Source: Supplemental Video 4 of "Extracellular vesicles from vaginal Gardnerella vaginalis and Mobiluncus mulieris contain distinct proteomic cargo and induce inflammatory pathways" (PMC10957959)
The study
The authors isolate bacterial extracellular vesicles (bEVs) from cultures of Lactobacillus crispatus, Gardnerella vaginalis and Mobiluncus mulieris, and test how human cervical and vaginal epithelial cells and monocytes interact with them.

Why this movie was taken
It belongs to a live-imaging set pairing each bEV type, or a culture-medium control, with each epithelial cell type. Here, human endocervical cells (End1/E6E7 line) on a gelatin-coated glass-bottom dish were stained with a CytoPainter dye (green), then given G. vaginalis bEVs labelled with rhodamine B isothiocyanate (red), 10^9 per sample. Single-panel confocal view (Zeiss 880), one image per minute for 30 min, from about 30 min to 1 h after adding bEVs; played at 6 frames per second. No clock or scale bar is visible in the frames supplied. Cell arrangement differs between the first and last frames; whether the field shifts is not stated.

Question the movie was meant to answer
Where is the red bEV signal relative to the green cells, and does this change during the recording?

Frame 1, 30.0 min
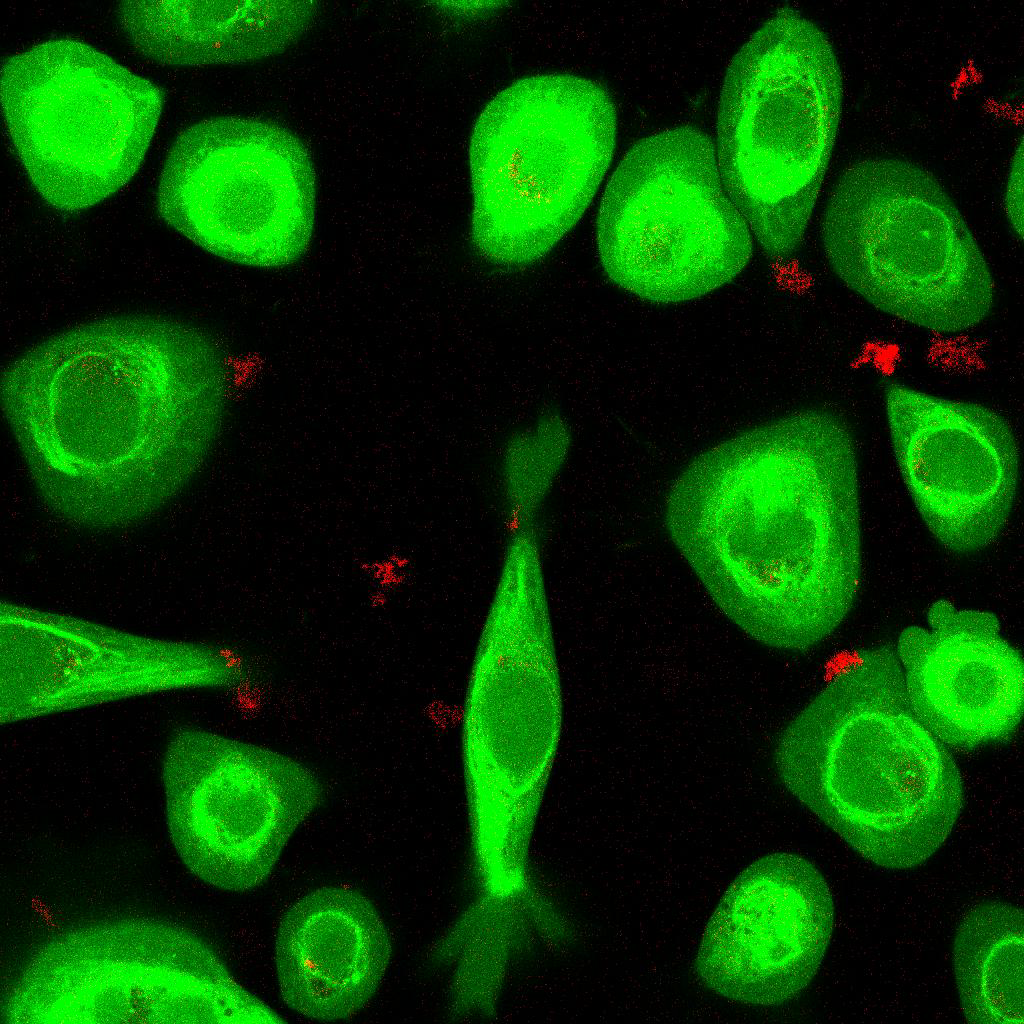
These endocervical epithelial cells come from the mucus-secreting lining of the cervical canal, here growing sparsely enough to spread and crawl individually. Gardnerella vaginalis, a bacterium associated with bacterial vaginosis, sheds vesicles that can carry bacterial proteins to host cells without direct bacterial contact. In other systems, epithelial cells bind such vesicles, internalise them by endocytosis and move them toward perinuclear endosomes and lysosomes. The experiment asks whether that happens here, and how the vesicle signal redistributes over the next half hour.

About 30 min after addition, the rhodamine-labelled material already occupies two settings. Ragged patches lie in the gaps between cells or against their margins and tapered tips; individual bEVs are usually too small to resolve, so these are probably aggregates stuck to the gelatin or cell surface. Fainter grains fall within several cell outlines, often beside the nucleus, as expected if uptake has begun, although one frame cannot exclude surface-bound vesicles or lysosomal autofluorescence.

The CytoPainter dye is concentrated around nuclei, partly in filament-like arcs. Most cells look intact; a spindle-shaped one extends thin, broadened protrusions at both ends, suggesting motility, while one rounded cell bears blebs, perhaps from stress, death or division-related rounding.

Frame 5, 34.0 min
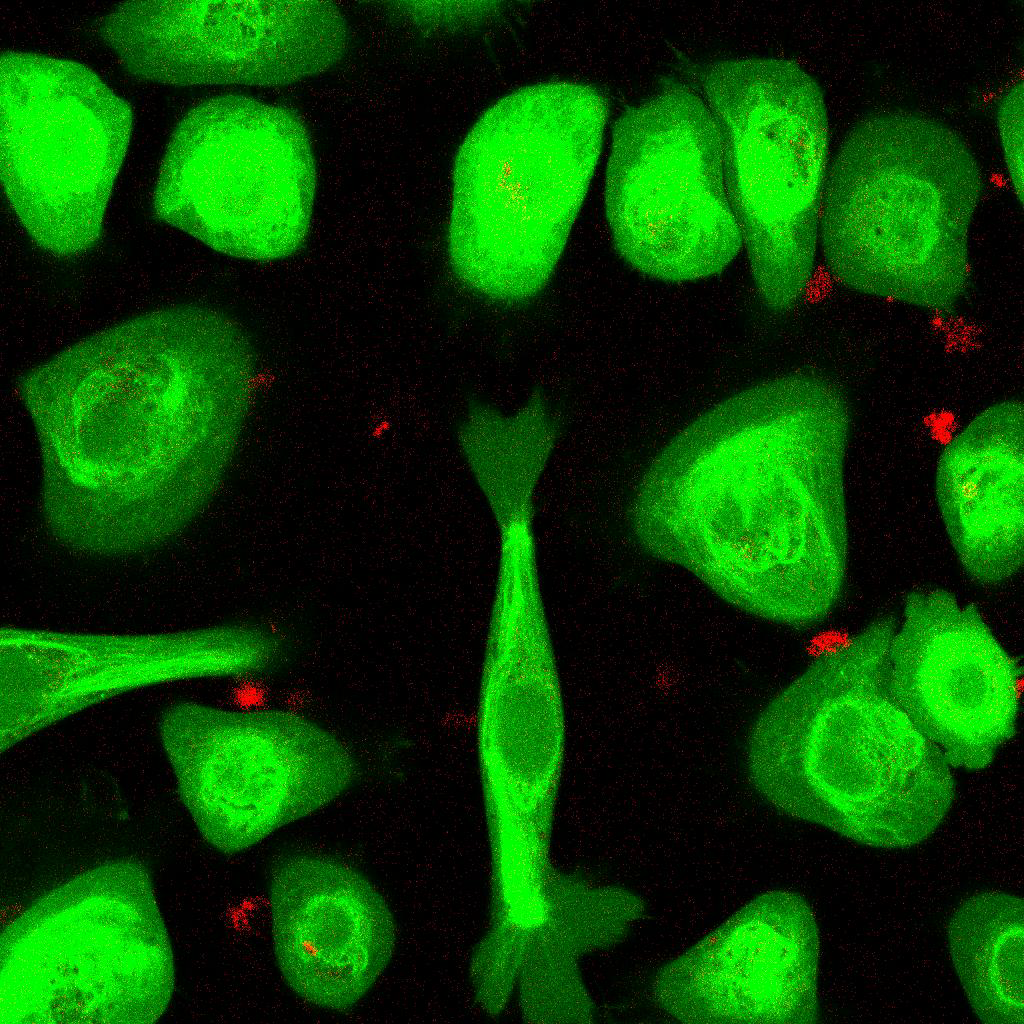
The crawling cells are now probably moving the bEV aggregates as well as growing around them. As the small tapered cell next to a ragged aggregate draws back its tip and rounds up, the aggregate shortens into a compact clump and travels with its edge, while a neighbouring patch shifts about a quarter as far. That argues against simple field drift and favours attachment to the cell, perhaps through retraction fibres too thin to see.

Other material comes into the focal plane without moving: the clump beneath the long protrusion brightens roughly fivefold in place, and a new aggregate appears beside the lower small cell, faint at 33 min and distinct at 34 min. Settling would do this, but focus is also changing, since cell outlines widen and filaments now cross several nuclei.

In the tapered cell, perinuclear grains gather into one bright spot by 32 min, which then looks ring-like. This fits internalised cargo collecting in an endosome or lysosome, but with focus shifting, new uptake is not shown.

The spindle-shaped cell fans out both lamellae. The blebbing cell's round blebs become a jagged, ruffled margin, which favours active re-spreading over death.

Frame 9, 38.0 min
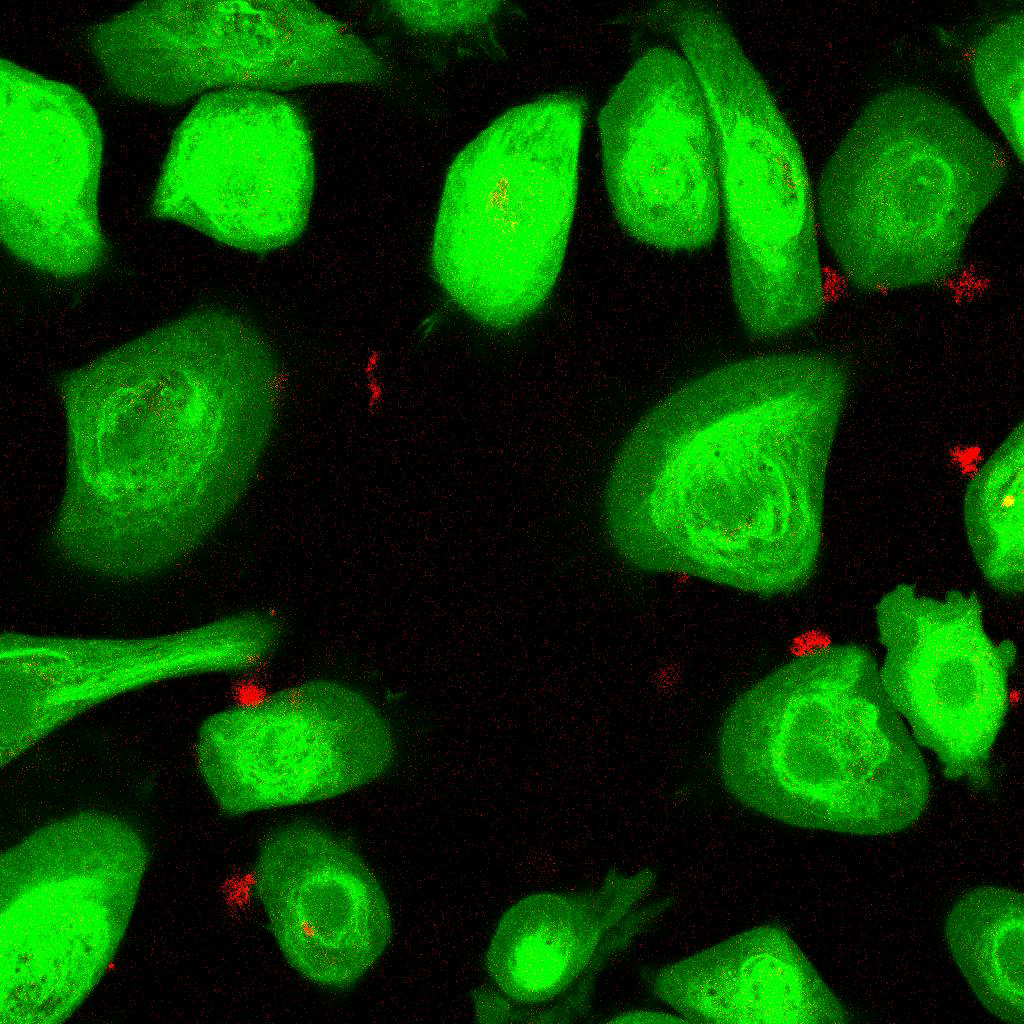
The spindle-shaped cell resolves its tug-of-war between two leading edges. Its upper lamella narrows by 36 min, and within the next minute that end lets go and the body snaps into a rounded mass at the lower end, where flattened lamellae still hold. So fast a recoil suggests stored actomyosin tension released as adhesions failed, a familiar step in cell migration. The bEV aggregate on its flank leaves at the same time, and a fainter patch appears near the rounded body, so it was probably dragged along.

The lower small cell meanwhile acquires an aggregate: the patch that came into view beside it more than doubles by 35 min, touches its margin by 36 min and stays there as the cell moves. This is the clearest contact formed so far, but at the surface. The clump beside the right-hand tapered cell also keeps pace with that cell, whereas the one under the long protrusion holds still as a small cell advances against it. A stringy aggregate in open space changes shape each minute, drops out of view at 36 min and returns, as suspended material tumbling through the focal plane would.

The tapered cell's perinuclear signal is a spot at 35–36 min, a ring at 37 min and a spot at 38 min, so that alternation is probably a focus effect. Uptake elsewhere shows no clear increase.

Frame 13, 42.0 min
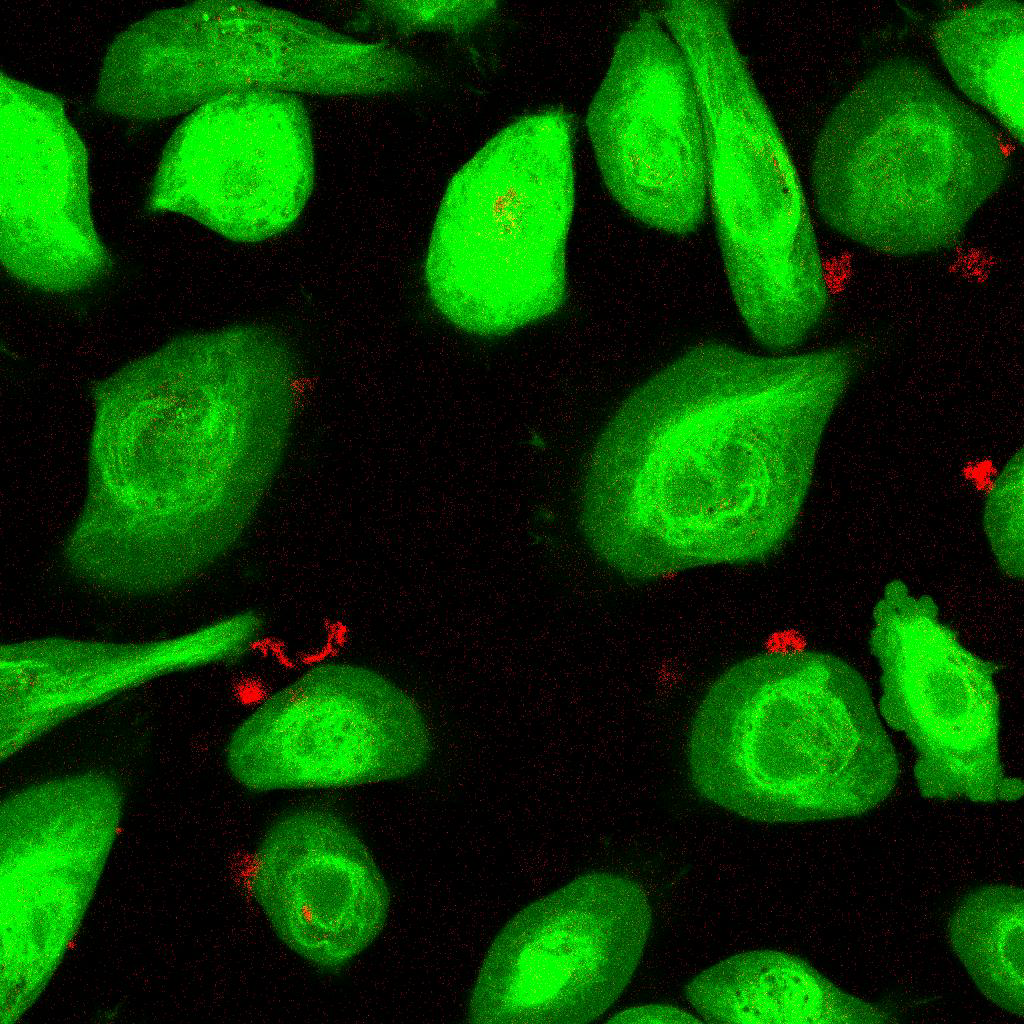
The spindle-shaped cell finishes its recoil and rebuilds its grip. Its last ragged lamella is nearly gone by 39 min, leaving a compact cell that broadens into a smooth oval by 42 min, probably as fresh adhesions form. The blebbing cell lengthens and parts from its neighbour while rounded lobes persist at both ends, so it seems to protrude partly by blebbing, where pressure pushes out weakly anchored membrane; re-spreading is therefore incomplete.

bEV aggregates keep following cell edges: the clump capping that neighbour shifts with it, while a nearby faint patch stays put. By 40 min a curved chain lies between the long protrusion and the small cell, then nearly holds still. Suspended material probably settled there. In the same minute a stringy fragment is back in the upper gap after vanishing at 39 min, so at least two bodies of material are present and one is still drifting through the focal plane.

Perinuclear grains in the bright upper cell are about half as strong again as at 30–34 min. Settling of endosomal cargo into a cluster could do that, but so could focus on a cluster already there, so it is not proof of uptake. Other cells show no clear gain. The tapered cell's bright spot disappears as that cell leaves the field, so this is not evidence of degradation.

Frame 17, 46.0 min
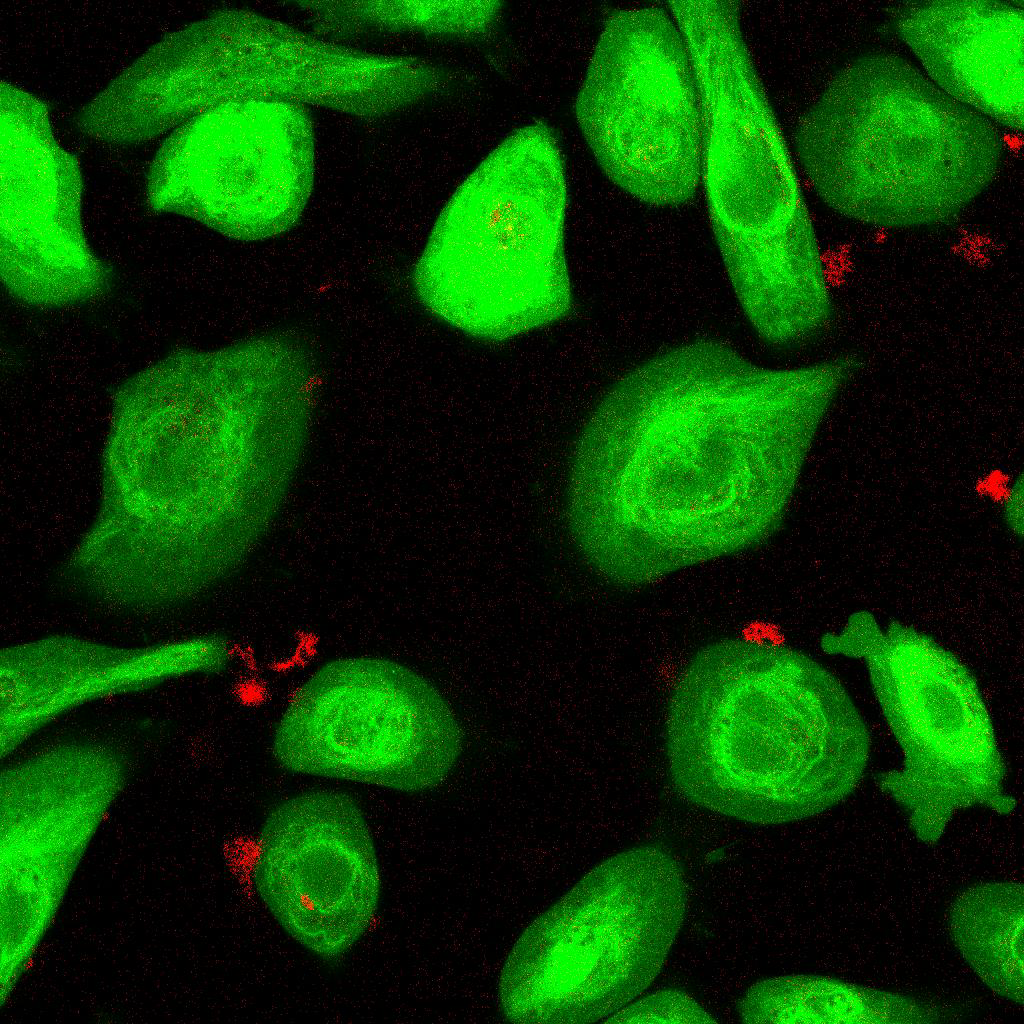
The long protrusion is now retracting and pulling a bEV aggregate with it. Minute by minute, the curved chain beside its tip shifts in step with the withdrawing tip, while the compact clump just below stays fixed. The chain is therefore probably tethered to the cell by thin fibres or surface contacts, rather than settled as it seemed at 42 min.

The small cell backs away in the opposite direction. A faint bEV patch that had lain inside its outline stays put and ends at its margin, so it was probably beneath or against the cell; overlap alone does not prove uptake. By contrast, the lower small cell keeps a compact spot beside its nucleus, the better candidate for endosomal cargo, though it shows no clear gain.

The blebbing cell pushes out broader, ragged lobes at both ends, so re-spreading is progressing. Its rounded neighbour moves away, carrying its capping clump along, and its advancing margin reaches a stationary faint patch.

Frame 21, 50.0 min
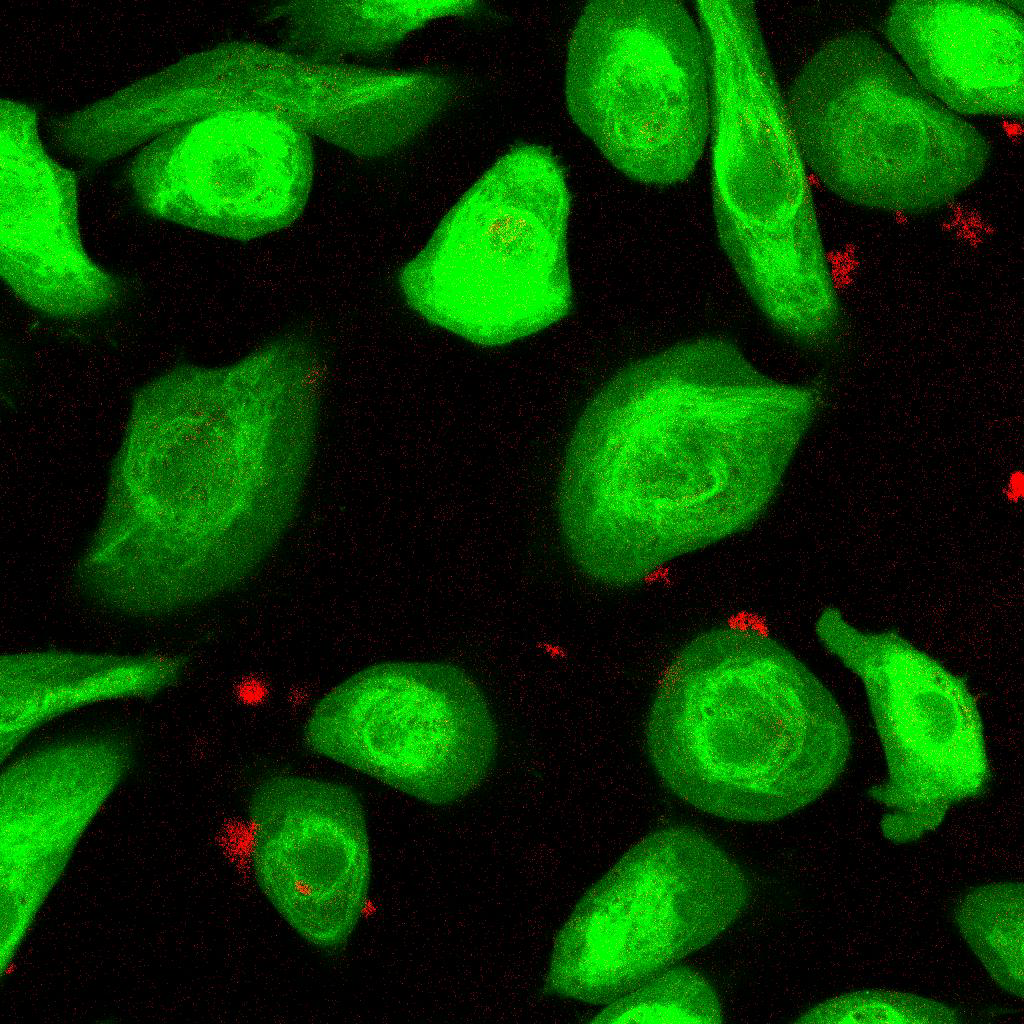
The long protrusion keeps withdrawing, but it no longer carries its bEV chain: only a fragment remains at 47 min and nothing by 48 min, while the compact clump beneath stays fixed. Any tether to the tip was therefore weak or short-lived, and the chain probably detached or left the focal plane, since no matching signal appears inside a cell.

Other bEV material is still arriving. A patch emerges in the open gap by 49 min and stays there, and one against the large angular cell's lower margin, until now a faint, intermittent speck, strengthens from 48 min. The lower small cell gains a second edge patch on the side opposite its first, also brightening from 48 min. All fit suspended aggregates settling, although small focus changes would help.

As the small cell crawls away, the faint patch it once covered is left entirely exposed, confirming that overlap was not uptake; the round cell now spreads across another such patch. The lower small cell's perinuclear spot and its edge-bound aggregates shift together with the cell, so they are cell-associated, but movement alone cannot place the spot inside an endosome.

The blebbing cell withdraws a lower lobe while its upper lobe narrows into an arm.

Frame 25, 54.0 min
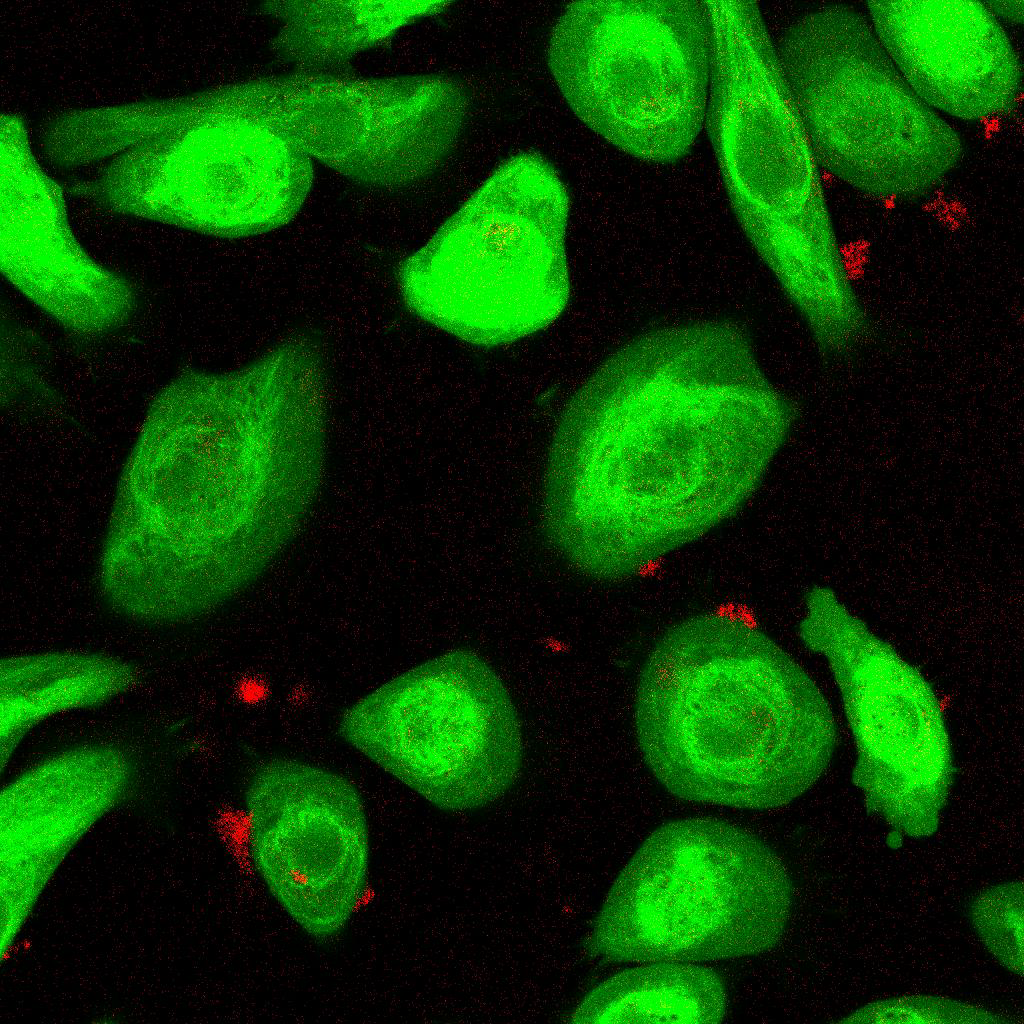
The upper round cell retreats with bEV aggregates still on its margin, good evidence that they stick to the cell: both patches along its lower edge move back with it. The patch flanking the adjacent elongated cell shifts sideways toward them as that cell's flank moves, but does not follow its tip, so it is tied to the flank or the substrate beside it. The clump capping the lower round cell keeps pace with that cell, though its in-focus signal has been falling since about 45 min. The compact clump and open-gap patch stay put, so field drift cannot explain these movements.

The bEV-marked small cell is now clearly polarised: it advances away from the fixed clump and draws its rear into a tapered tail. The lower central cell similarly extends its front and pulls in its narrow rear.

The blebbing cell becomes a continuous spindle, but its end lobes still change shape each minute, so its adhesion is probably unsettled. A small bEV patch stands out at its outer margin at 54 min, too late to judge binding.

The lower small cell's perinuclear spot travels with it without gaining signal; further uptake remains unshown.

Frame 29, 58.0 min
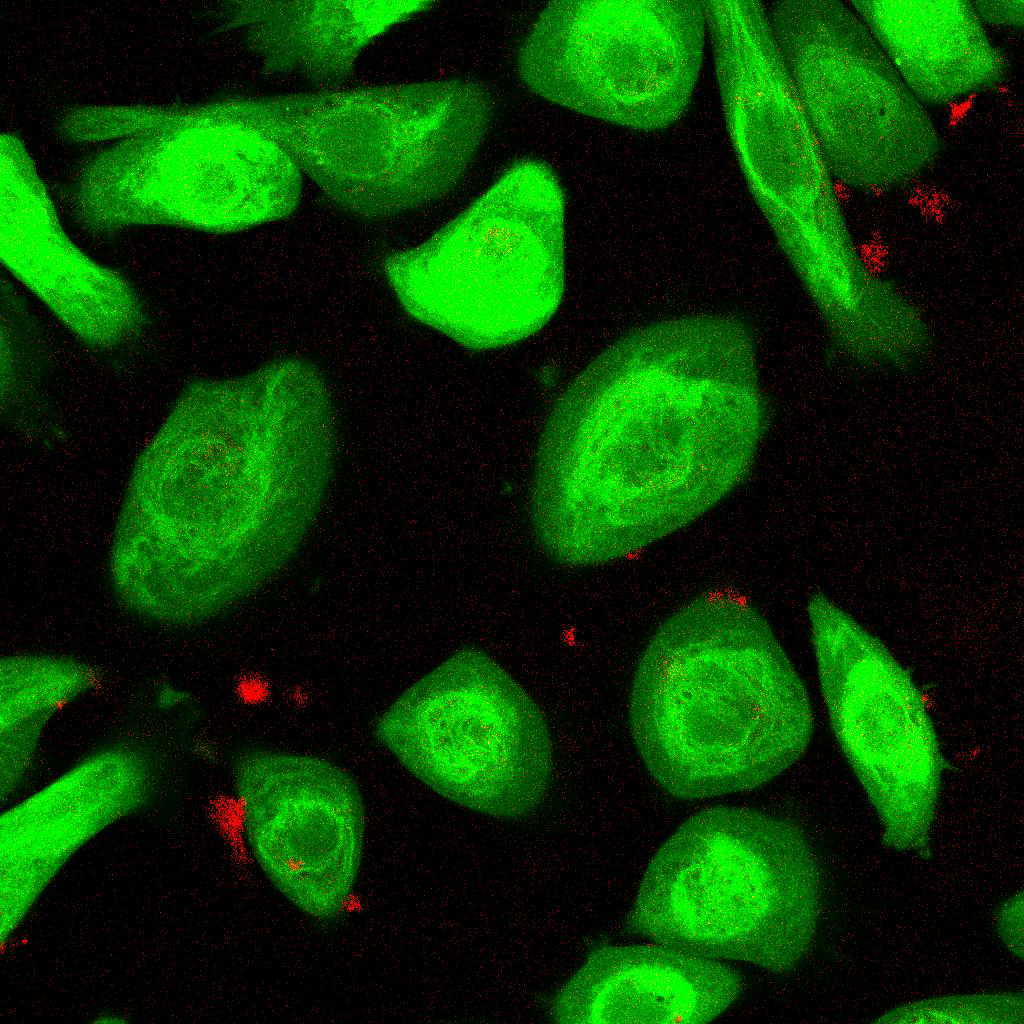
The elongated cell moves from a narrow tip to a broad, thin lamella, which starts as a small fringe at 55 min and widens through 58 min, probably by actin-driven protrusion. The bEV patch on its flank shifts outward only slightly and dims while the lamella advances past it, so it stays at the cell's side or on the substrate there rather than riding the front.

The blebbing cell pulls in its swollen lobes and tapers into a smoother spindle with short spikes along its margin. The small bEV patch there persists and moves inward with that edge, supporting attachment.

The round cell extends a blunt point toward its bEV cap, which now overlaps the margin and has dropped to about a third of its 54 min signal. That could be early engulfment, but a focus shift of the cell edge would look the same. The faint patch beneath this cell has not moved although the cell has, so it lies on the substrate rather than inside. The central and lower central cells keep crawling.

The lower small cell's perinuclear spot persists and, at 58 min, is dimmer rather than stronger. The compact clump stays fixed at steady brightness, so overall signal loss is not the reason.

